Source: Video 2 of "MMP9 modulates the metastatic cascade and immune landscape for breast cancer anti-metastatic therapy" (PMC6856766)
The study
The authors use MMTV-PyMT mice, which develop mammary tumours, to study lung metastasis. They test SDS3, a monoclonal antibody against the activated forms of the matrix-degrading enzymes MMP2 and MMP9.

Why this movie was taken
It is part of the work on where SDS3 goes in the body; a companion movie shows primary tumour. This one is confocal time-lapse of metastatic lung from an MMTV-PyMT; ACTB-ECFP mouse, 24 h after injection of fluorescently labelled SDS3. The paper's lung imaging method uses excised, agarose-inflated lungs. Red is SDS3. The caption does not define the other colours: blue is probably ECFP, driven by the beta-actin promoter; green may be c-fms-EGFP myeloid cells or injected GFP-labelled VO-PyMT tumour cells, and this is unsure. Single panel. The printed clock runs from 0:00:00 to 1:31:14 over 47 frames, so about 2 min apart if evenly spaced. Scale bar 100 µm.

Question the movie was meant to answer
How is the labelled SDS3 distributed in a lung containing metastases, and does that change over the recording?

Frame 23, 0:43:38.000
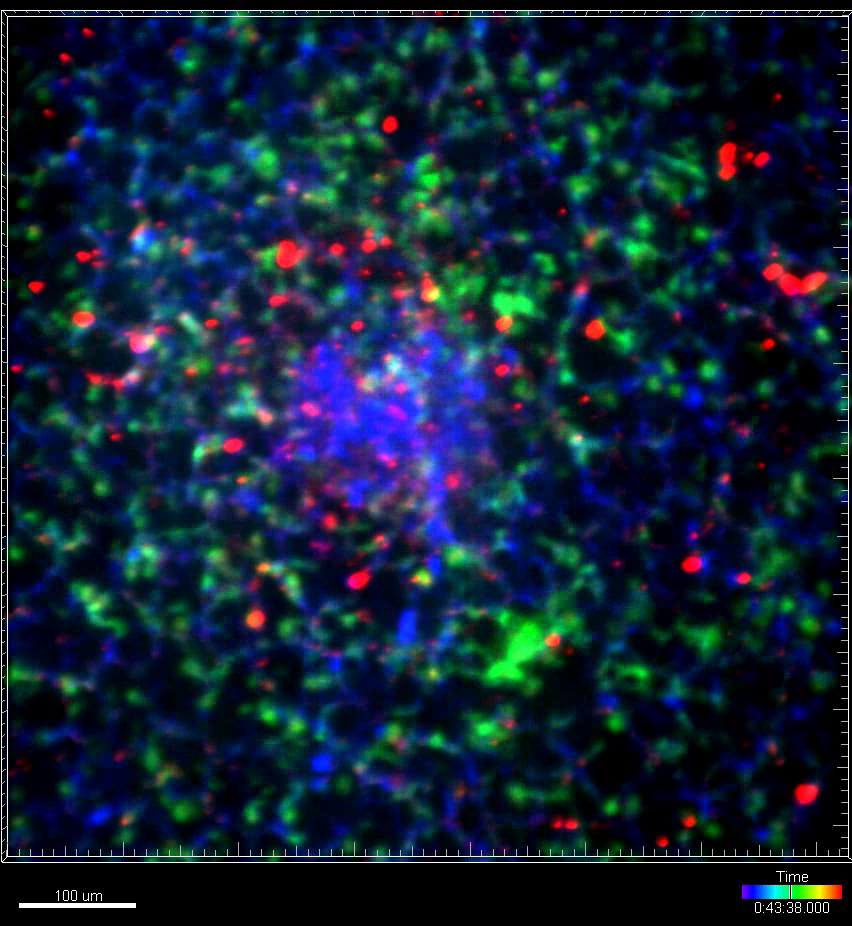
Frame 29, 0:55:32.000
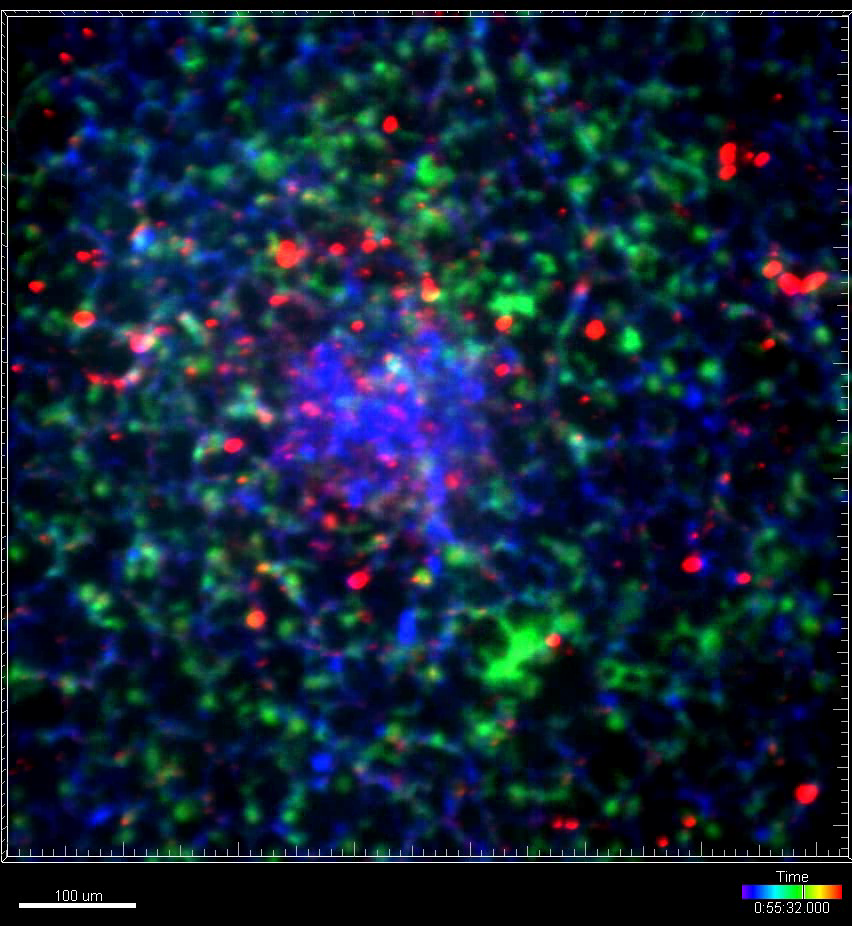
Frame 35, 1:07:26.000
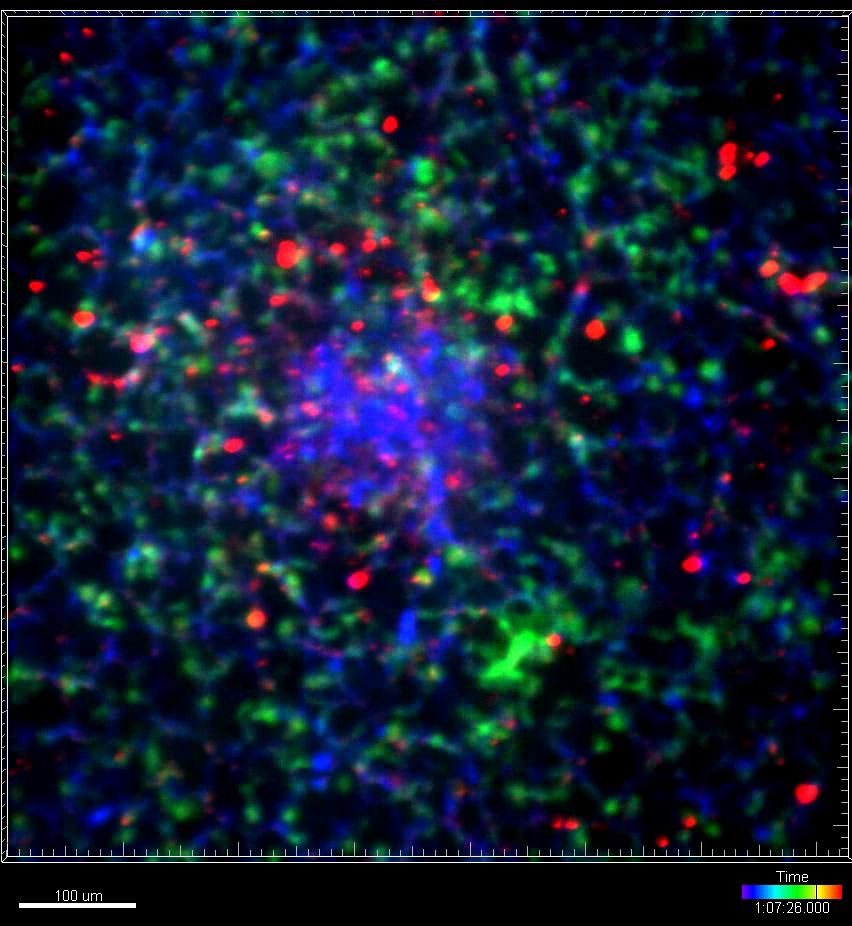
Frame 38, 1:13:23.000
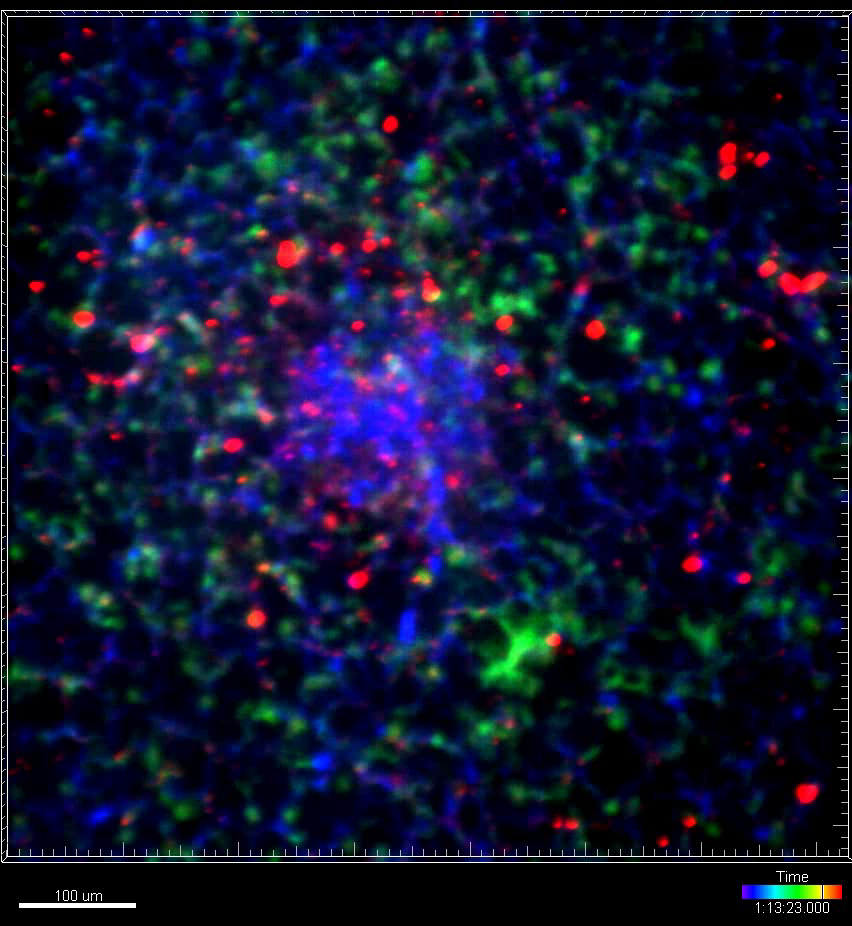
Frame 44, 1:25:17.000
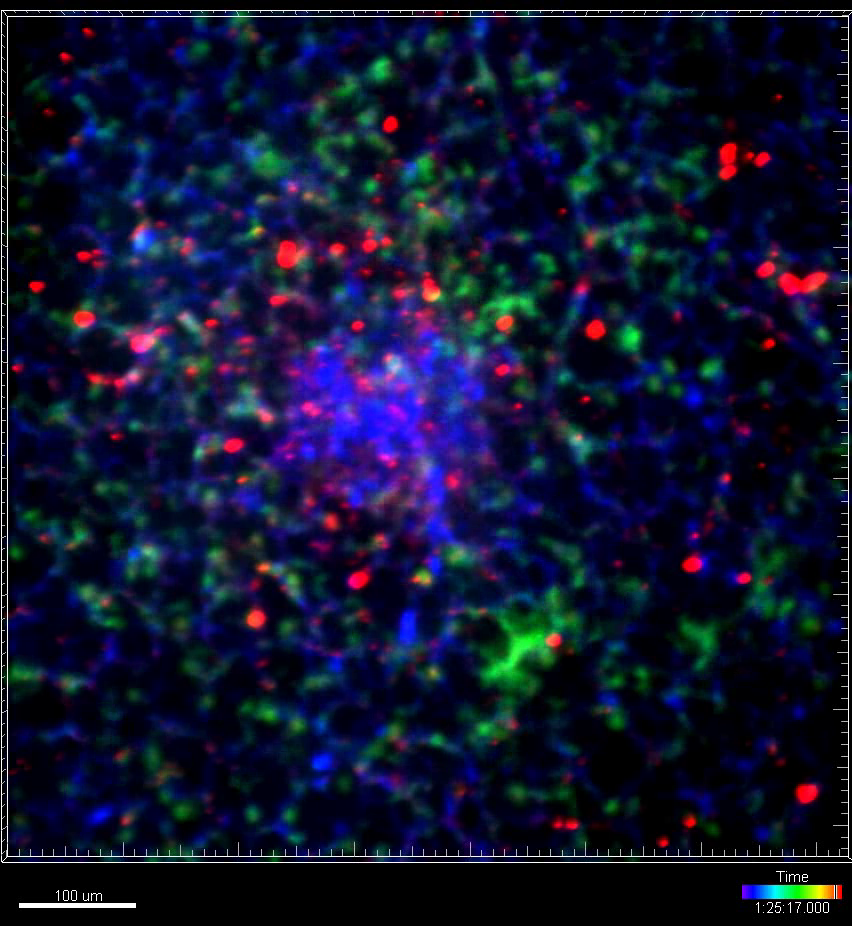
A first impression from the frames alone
A third-label cell contacts a large SDS3 deposit, then leaves carrying a compact SDS3 spot. Frames: third-label signal spreads onto the outer flank of the deposit at about frames 22-24. It compacts there through frame 29, and a small double-positive body then separates and stays apart to the end. The deposit keeps its place and approximate size. Earlier notes found that spot and cell travel as a unit. Inference: this is the clearest antibody transport in an otherwise static field. The path runs along or away from the metastasis rather than into it, so motile cells could export antibody or active-enzyme complexes from the tumour margin. The cell held faint SDS3 before contact, so condensation of older cargo is as likely as pickup.

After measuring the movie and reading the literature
Myeloid cell leaves antibody deposit with bright spot
In one event in one movie, an immune cell already faintly loaded with a labelled antibody overlapped a large antibody deposit for about a quarter of an hour and came away with its antibody in one bright spot, but the movie cannot show whether it took antibody from the deposit or only packed together what it already held.

The movie cannot decide between pickup and packing: that needs raw z-stacks, an unsaturated antibody budget and labelled IgG, none available. What follows rests on one event in one movie.

The event is real. Green cells in this lung are c-fms-EGFP myeloid cells, as the figure made from this movie states. Beside the metastasis lies a large, bright and nearly immobile SDS3 deposit. At frames 17-22 two green patches come together on its outer side, and the resulting body contains diffuse red. At frames 23-24 it elongates, brightens and overlaps the deposit's flank, staying to frame 29. By frame 32 it has moved to the upper left with a compact red spot at its trailing end, and the two remain joined for the last 30 minutes. Drift in this period is under 0.2 pixel. Of 350 late red spots it is one of three without an early counterpart.

How the spot arose is unclear. The cell was not empty on arrival: peak red was 66-70 above background before contact and 210-224 after, while half-maximum area fell from about 95 to about 60 pixels. That looks like concentration. The one comparison cell, with no large deposit beside it, also compacted its red (area about 155 to 80 pixels), but its total hardly changed. Here summed red rose about 2.6-fold, summed green fell, and area above a fixed red threshold grew, all of which favour added antibody.

The deposit does not confirm that. Its contact-side rim dimmed about 11%, but partly before contact, and seven other deposits lost 3-15%. Saturation hides its interior. A second green patch overlapped it without a spot following, so 1 of 2 overlaps gave one. Black-level clipping and projection may inflate the gain (inference). I put concentration of old cargo at 40%, pickup at 38%, a hidden second cell at 19%.

The route is mildly outward in this one cell. That does not support general export of antibody or enzyme complexes from the tumour margin; the dye does not report bound enzyme.

The same event was seen in 0 of 5 companion movies, none a true negative. Video 3 shows mobile SDS3-positive bodies around a metastasis, without the myeloid marker. The paper reports myeloid uptake, possible Fc-receptor uptake and swarming, but not this contact. Uptake and packing by phagocytes is ordinary biology; what is new is this single-cell sequence.

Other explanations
1. Pickup from the deposit (Fc-mediated uptake, trogocytosis or handover), about 38%. For: peak red rises about 3.3x and summed red 2.3-2.6x while summed green falls, so general brightening or a focus shift does not explain it; red rises at first contact (f23-24). Against: the deposit budget did not show it. The W-NW rim fell before contact (175 to 167) as well as after (to 146-148); seven other deposits lost 3-15% with no such event looked for; rim loss is by my estimate below a tenth of the gain; saturation hides the interior. A second green patch overlapped the deposit and left no new spot, so a spot followed 1 of 2 overlaps.
2. Projection or mistaken identity, about 19%: a spot-bearing cell at another depth, or hidden behind the deposit, emerges as the first cell passes. For: no z data; two green patches were present and a faint one remains near (258,269). Against: bright green body continuous from frame 23; spot attached for the last 30 min.
3. Bleed-through or drift as whole cause, about 3%. Against: spot sits at one pole of the green body; pixels gaining 60-100 green gain about 3 red on average; drift negligible. The few pixels gaining 100-200 green gained 12 red on average, far below the spot.
Export of active-enzyme complexes from the margin is untested: the dye does not report bound enzyme, and by the paper's lung method the lung is excised.

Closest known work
Nearest opened: PMC6856766 (source; passages, Figs 3 and S3). Same antibody, cells and tissue; reports myeloid uptake, possible Fc uptake and swarming. Left as new: one cell followed in time at one deposit, with its red signal becoming compact as it leaves.
PMC4358226 (opened, passages): lymph-node macrophages capture tumour-derived antigen that reaches follicular dendritic cells; cites immune-complex relay by macrophages and B cells. Same general idea of cell-borne label; differs in tissue and cargo.
PMC13122985 (opened, passages): review of antibody-dependent phagocytosis with intravital imaging; there whole opsonized cells are engulfed.
PMC7984381 (opened, passages): phagosome maturation by fusion, fission and inward movement, a known basis for cargo concentrating.
PMC7145114 (abstract only): SDS3 in heart, a cardiac function study.
Work on macrophages removing anti-PD-1 from T cells, and on lung myeloid cells ingesting tumour fragments, is recalled only; the ids I tried were not in the open collection, so untested.

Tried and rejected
Drift, frame splicing and the frame 36 green drop as causes. Green-to-red bleed-through. Antibody budget between deposit and cell: cannot be closed because of saturation and projection, and rim loss is within the 3-15% lost by other deposits. Other examples here: the (610,90) cell compacts without a large deposit. A second green patch over the deposit's east lobe (f35-41) gave no new red spot and no marked change in lobe red (170 to 167); n=1. Flank-window red excess peaked at about 21,000 (f32-35) and fell to about 10,800 by f47, while the spot itself fell only from about 22,000 to 19,300, so surrounding background also changes. V3 red pixels 120-160 px out rise from 927 to 2,932, which does not separate leaving from arriving cells.

